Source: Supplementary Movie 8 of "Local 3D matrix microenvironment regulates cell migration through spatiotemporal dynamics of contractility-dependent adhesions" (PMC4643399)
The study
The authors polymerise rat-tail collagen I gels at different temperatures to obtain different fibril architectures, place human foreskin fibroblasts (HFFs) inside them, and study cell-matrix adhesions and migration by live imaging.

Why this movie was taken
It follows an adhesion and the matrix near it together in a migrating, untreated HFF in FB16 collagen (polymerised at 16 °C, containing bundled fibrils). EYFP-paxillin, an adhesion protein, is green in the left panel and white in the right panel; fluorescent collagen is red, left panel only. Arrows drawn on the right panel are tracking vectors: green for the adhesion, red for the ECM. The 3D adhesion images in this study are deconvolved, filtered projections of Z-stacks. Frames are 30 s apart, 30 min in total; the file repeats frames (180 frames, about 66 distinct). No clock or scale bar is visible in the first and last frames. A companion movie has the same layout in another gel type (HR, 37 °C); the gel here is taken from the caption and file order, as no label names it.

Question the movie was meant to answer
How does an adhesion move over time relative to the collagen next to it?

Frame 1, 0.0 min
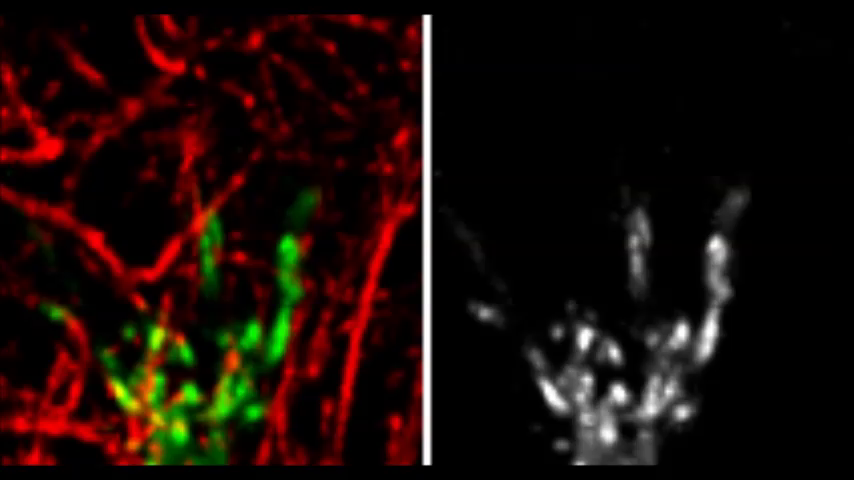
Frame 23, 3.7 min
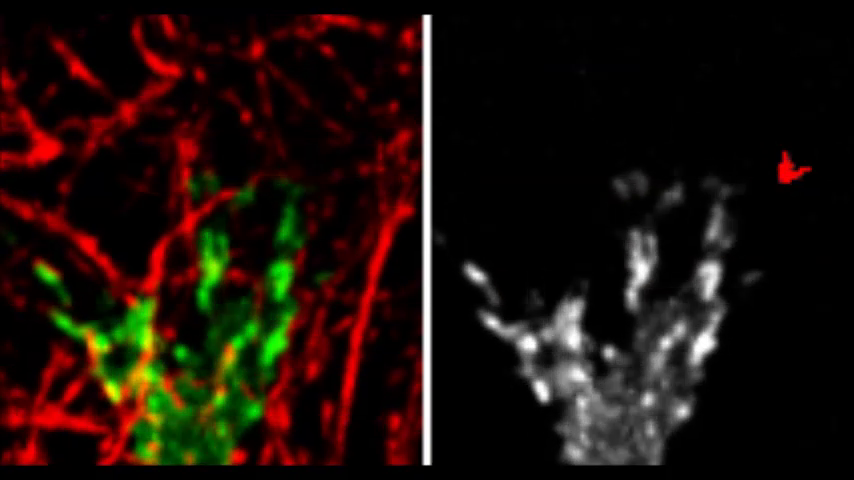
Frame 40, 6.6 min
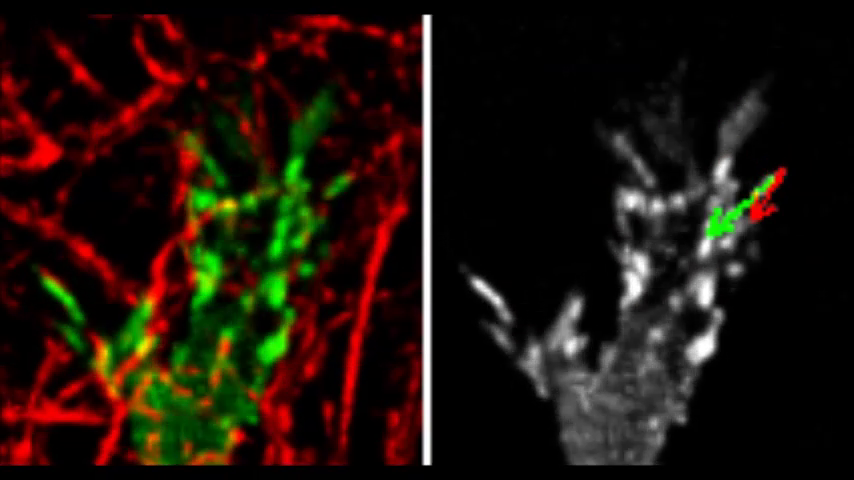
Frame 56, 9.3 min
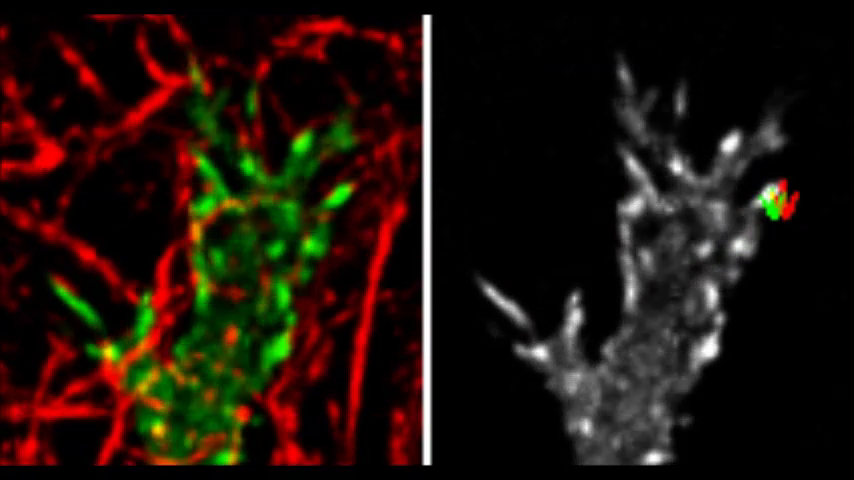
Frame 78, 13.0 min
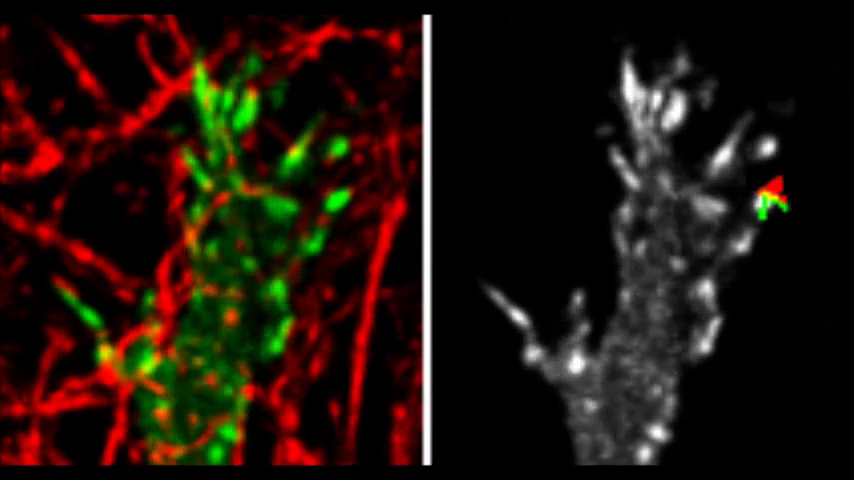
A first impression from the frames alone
A new adhesion bridges two collagen pieces just as they become one continuous flank track. Seen: paxillin appears at about 2.5-3.4 min in the gap between the vertex of the V and the strand below, forming a wedge and then a streak. Over the same minutes the V's right arm steepens, and by 6.6 min it runs continuously into the lower strand, after which the streak shrinks (mostly gone by about 13 min). Inference: the cell may grip two bundles at once and pull them into line, making a track that its body then follows, and drop the grip when the job is done. The notes link the bundle's reorientation to general pulling, not to a specific bridging adhesion.

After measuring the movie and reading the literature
Collagen was converging before the bridging adhesion appeared
In one cell, a new adhesion grows beside the join of two collagen strands as they line up, but nearby collagen was already being drawn together, the straight line lasts only a minute or two before it kinks, and a streak later returns, so the idea that this adhesion builds a track and then lets go is not supported.

Depth, force and local release of the adhesion cannot be tested in this file, and there is one event in one cell. Within those limits, the first reader's description is mostly right and its causal story is not supported.

At the cell's left base a V-shaped collagen bundle lies above a thinner strand. Paxillin fills the gap between them from about 1.8 min, plateaus at 3.7 min and fades after 9 min. The arm of the V steepens from 33 to 9 degrees from vertical by about 4 min, and the red path between the pieces brightens.

Convergence began earlier. While gap paxillin was flat, to 1.4 min, the arm made about 15% of its turn. By 1.8 min, after subtracting far-field motion, five of eight landmarks had moved inward by more than 2 px: the V, a right-hand strand that the streak does not touch, the lower strand, a lower-left node and the left fibre. Paxillin was already present on several of these fibres at frame 1. I infer that general contraction started the movement and that the adhesion formed in the closing gap.

Several measurements cut the other way. Three of eight landmarks do not fit. Most of the turn coincides with faint paxillin entering the gap, within about a frame. The arm's crossing point shifts left by about 6 px between 2.3 and 4.1 min, and general backward pulling does not explain this. A local contribution from the new adhesion therefore remains possible.

The "track, then release" part fares worse. The pieces are in line for only a minute or so, then kink and fold into a loop. The streak lies left of the strand, and paxillin returns at the site at 16-18 min. A dim strand tip nearly reached the V at frame 1, and the images are projections, so contact in depth is unproven.

The source paper already states that fibroblasts pull front matrix back and matrix near the body forward. Its supplementary figure of this cell tracks another adhesion and omits this corner. In the one other bundled-gel movie measured, fibres also converge, but no clear bridging event was found in four movies, none of which is a fair test. The nearest work opened, PMC7374753, shows fibroblast protrusions reaching a neighbouring fibre and pulling it in.

What is left as new is small: a possible extra pull by a short-lived adhesion at a closing collagen junction. It would need Z-stacks, many junctions and local release of the adhesion.

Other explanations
(a) Bridging adhesion initiates alignment, then lets go. For: near-simultaneous fast phase and leftward shift; streak tip reaches the V at 4-5 min. Against: earlier turning (15%) and convergence (5 of 8 landmarks), later kink, returning streak. A faint early protrusion below detection could soften the timing argument. About 8% as initiator; about 30% as a contributor to the fast phase, which is compatible with the best explanation.
(b) Strands at different depths crossing in projection. For: projected Z-stacks and near-overlap at frame 1. Against: after meeting they stay together and brighten. About 15%; no Z to test it.
(c) Drift, bleed-through or display. Opposite motions of fibres and sideways separation of streak and red strand argue against. About 5%.

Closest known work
PMC4643399 (opened): the source; general pulling-in of front and rear matrix is reported, this junction is not. PMC7374753 (opened by passages), nearest for the bridging idea: fibroblast lateral protrusions attach to neighbouring fibres, with paxillin at the attachment sites, and deflect them inward over about 12-18 min. Same: a protrusion reaches a fibre and draws it in. Differs: suspended synthetic fibres, force measured, protrusion precedes deflection, no end-to-end joining in the passages read. PMC6414652 and PMC11743931 (search openings only): matrix stretch and recoil; modelled adhesion stabilisation along fibres. Left as new: only an undemonstrated local pull at one closing collagen junction.

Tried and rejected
A fixed-window arm angle exaggerated early rotation as the bend moved down; a registered frame was used instead. Strand angles after 10 min in a check jump to another fibre; a top-right template, one left-arm angle (-58) and the right-fibre angle control were unstable and not used. Raw landmark motion included shared drift; replaced with far-field subtraction. My earlier view that the arm was not swept sideways is withdrawn: its crossing moves left by 8 px net with little vertical motion. The FB4 movie was searched by eye for a gap event without a clear case, not a meaningful null.

